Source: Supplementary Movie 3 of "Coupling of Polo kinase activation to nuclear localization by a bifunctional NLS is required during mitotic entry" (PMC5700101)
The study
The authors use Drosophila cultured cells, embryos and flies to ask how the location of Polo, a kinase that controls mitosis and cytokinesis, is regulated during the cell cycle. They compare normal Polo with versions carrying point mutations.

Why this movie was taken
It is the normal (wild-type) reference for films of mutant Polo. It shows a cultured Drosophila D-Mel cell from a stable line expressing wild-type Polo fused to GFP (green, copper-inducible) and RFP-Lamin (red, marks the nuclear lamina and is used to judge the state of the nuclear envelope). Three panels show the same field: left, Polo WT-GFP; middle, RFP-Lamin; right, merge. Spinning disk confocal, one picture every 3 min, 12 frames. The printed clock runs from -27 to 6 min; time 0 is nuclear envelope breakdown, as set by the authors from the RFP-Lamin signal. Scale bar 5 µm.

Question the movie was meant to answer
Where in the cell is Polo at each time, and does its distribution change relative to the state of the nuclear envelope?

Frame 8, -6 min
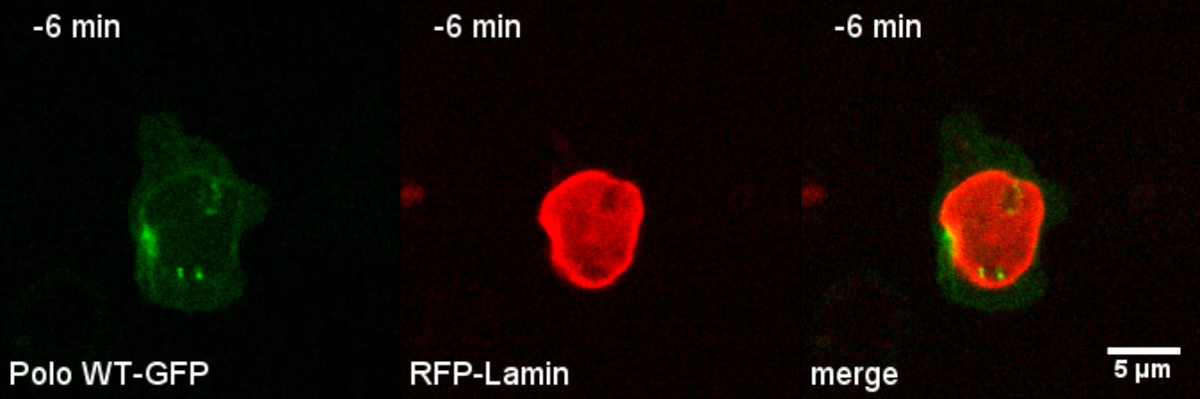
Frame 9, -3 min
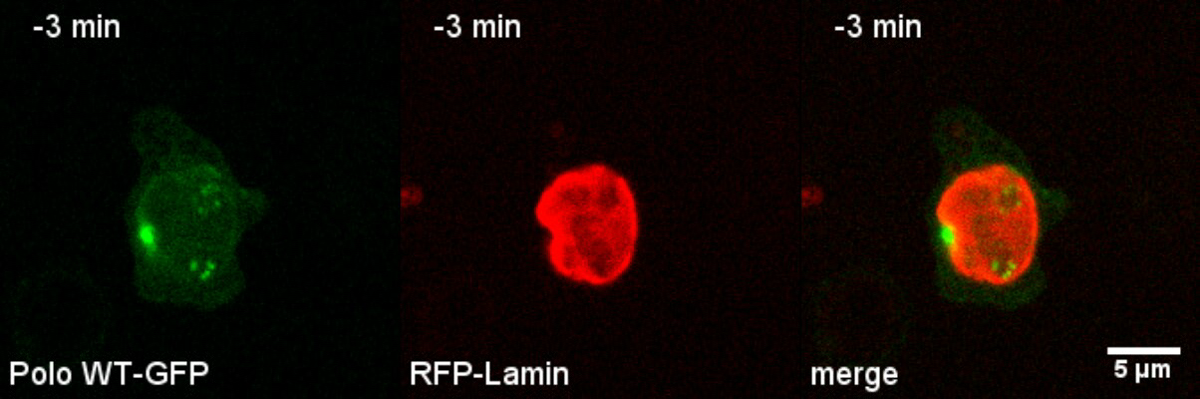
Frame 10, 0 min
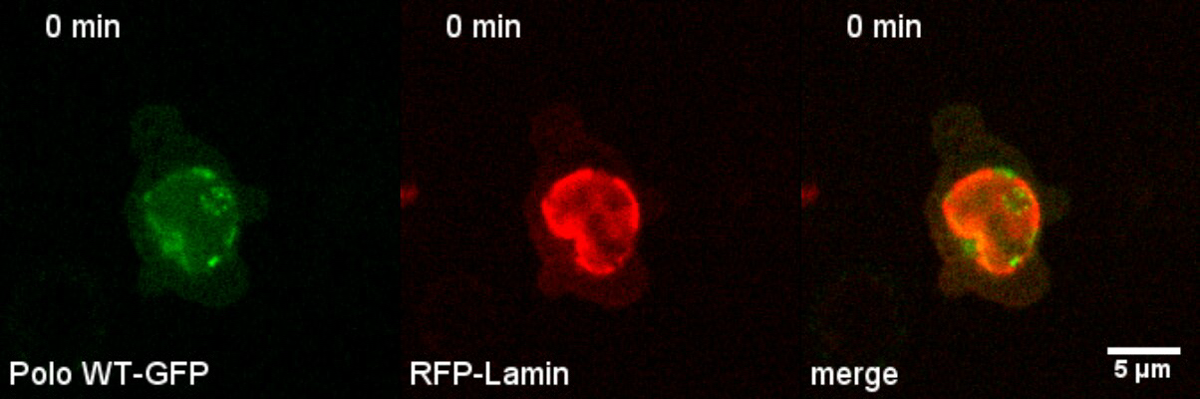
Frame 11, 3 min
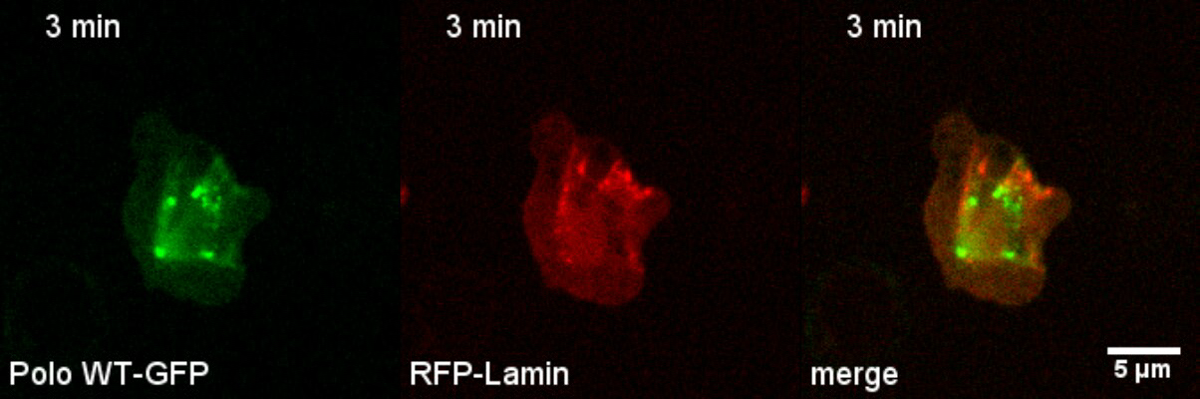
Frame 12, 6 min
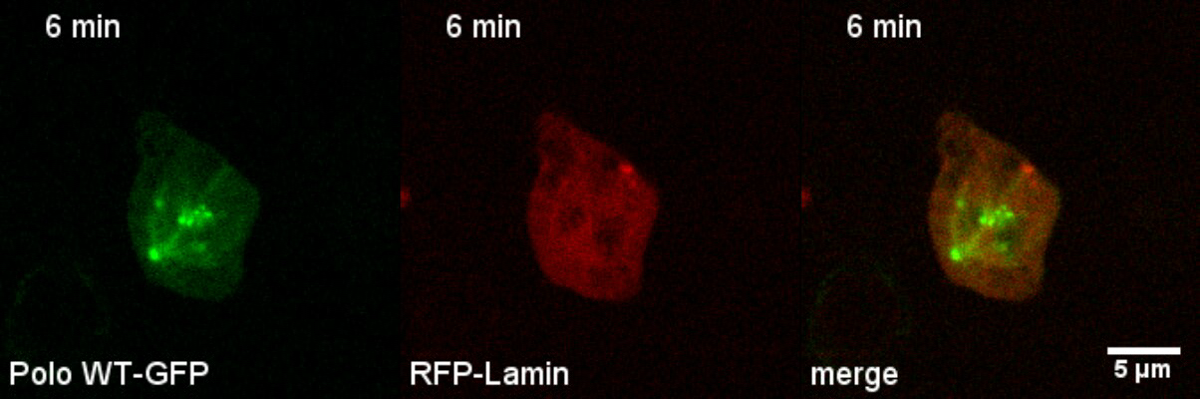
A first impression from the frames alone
Polo enrichment keeps rising through barrier failure and outlasts the lamina. Seen: the notes estimate nuclear-region Polo at about 1.5-2 times the cytoplasmic level at -3 min and 2.5-3 times at 0 min, when Lamin is already in the cytoplasm. It is still about twice at 6 min, when the lamina is almost gone. Expected: gradient-driven import should fail and a soluble protein should even out once the envelope opens. Inference: retention, by binding to chromatin or a spindle matrix or by surviving membranes, takes over from import without a visible break. Diffuse Lamin is also somewhat higher in this region at 3 min, which hints at a shared confinement. Imperfect mixing or greater cell thickness there could contribute.

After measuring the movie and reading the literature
Polo stays concentrated after the nucleus opens
In the filmed fly cells, the mitotic kinase Polo stays about two to four times more concentrated in the old nuclear area than in the rest of the cell for minutes after the nuclear envelope starts to break down, a behaviour already described in fly cells and embryos and whose cause these films do not settle.

Limits first. Nothing here tests mechanism directly: there is no inert protein, bleaching, membrane marker or fast imaging, and each condition is one cell.

In this wild-type cell Polo enters the nucleus before the lamina dissolves and stays concentrated afterwards. Nuclear-region over cytoplasmic Polo was 1.95, 3.39, 3.08 and 2.27 at -3, 0, 3 and 6 min. I repeated this with a region fixed from the lamin outline and bright spots removed: 1.77, 2.95, 2.96, 2.43. The enrichment is real. It rises to time 0; afterwards it is flat or falling depending on the region, so it does not keep rising. Cytoplasmic Polo partly recovers, which argues against perfect retention.

It repeats in the other 3 of 3 cells with Polo, although in Movie 5 the lamina never clears, and, weakly tested, in the embryo movie.

Cell shape and excluded volume explain part. Released Lamin is 1.83 and 1.49 times higher in the same pixels; Polo exceeds it 1.6-fold. In the Movie 8 cell, with a fixed region, Cdc25 evens out (1.11, 1.35, 1.07, 0.96, 0.89 from 0 to 12 min) while Polo is 1.97, 2.92, 2.57, 2.13 and 1.81.

A trapped leftover of imported protein is not the whole story in the T182A cell: excluded at -3 min (0.18), it reaches 3.07, 3.50 and 2.84 at 0-6 min, above Lamin at 2.00-1.59. But T182A binds microtubules more, and the import-deficient NLS7A forms do not clearly gather, so this cannot be extended to all Polo.

The control that the first reader asked for, a polo-box mutant, is printed in Supplementary Fig. 1b. It is bright in prophase nuclei, much fainter in the nuclear area at prometaphase, yet still faintly enriched in later spindles. By eye this supports docking for part of the enrichment and shows that another part does not need it. Which partner binds Polo, and whether surviving membranes slow its escape, is untested.

The paper prints this cell after breakdown but plots only up to it. The phenomenon is in print: a 2018 embryo study, opened, finds Polo, Cyclin B and Ran enriched in the spindle region after breakdown even without microtubules, and credits the spindle matrix. A 2007 study, opened, describes Polo::GFP peaking inside the nucleus at fenestration in S2 cells. What is left is a ratio against Lamin and Cdc25, and the T182A catch-up, in one cell each. Real, reasonable, and largely known.

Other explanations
1) Geometry, thickness or organelle exclusion alone: about 10%. For: Lamin 1.3-2.0 and Cdc25 up to 1.35-1.4 in the region; polo-box mutant keeps a faint diffuse enrichment. Against: Polo exceeds both markers in 3 of 3 cells where the barrier had clearly opened (main, Movies 4 and 8). 2) Imported pool leaking slowly through a membrane sheath as the main cause: about 17%, and likely a contributor at 0-3 min. For: straight, sharp edges at 3 min, S2 spindles are membrane-encased early in prometaphase, ratios drift down later. Against: T182A gathers from outside (1 cell); Cdc25 mixes in Movie 8 (1 cell). 3) Only centrosomes, kinetochores and unresolved spindle fibres: about 6%. For: spots and fibres fill about half of the region, out-of-focus fibres cannot be excluded. Against: spot-free ratio stays 1.8-3.0. 4) Display or saturation artefact: under 2%.

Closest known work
PMC6261614 (2018, opened), nearest: in Drosophila embryos Polo-GFP, Cyclin B and Ran remain enriched in the spindle region after NEB, also in colchicine, attributed to the spindle matrix; Greatwall is not. Same phenomenon and proposed cause; differs in system and in lacking a lamin ratio. PMC1894651 (2007, opened): live S2 cells, Polo::GFP accumulates inside the nucleus to a maximum read as full fenestration (n = 14); same cell type and same peak at opening; no ratio, no retention argument. PMC6003134 (2018, opened): S2 ultrastructure; membranes encase early prometaphase spindles; it cites Schweizer et al. 2015 (not opened, not found by search) for tubulin, Megator and Mad2 staying in the nucleoplasm about 10 min after fenestration. PMC11222656 (abstract only): tubulin in the nuclear volume of worm oocytes. Left as new: only post-NEB numbers against Lamin or Cdc25 in the same cell, and the T182A catch-up, one cell each.

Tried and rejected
Saturation, background drift, splicing: rejected. Spot removal and jitter did not remove the effect. My first statement that the ratio clearly peaks at 0 and falls was withdrawn: with a fixed region it is flat from 0 to 3 min. Also withdrawn: Cdc25 always 1.16-1.4 (hand-drawn); with a fixed region it returns to 0.9-1.1. Imported leftover as the only cause: disfavoured by one T182A cell, not excluded in WT. Docking as the only cause: disfavoured by the polo-box mutant's residual signal. Automatic Cdc25/Lamin ratio in Movie 7 discarded (unreliable background and mask). Not possible here: inert GFP, bleaching, membrane marker, z-stacks, Movie 6 (movie limit reached).

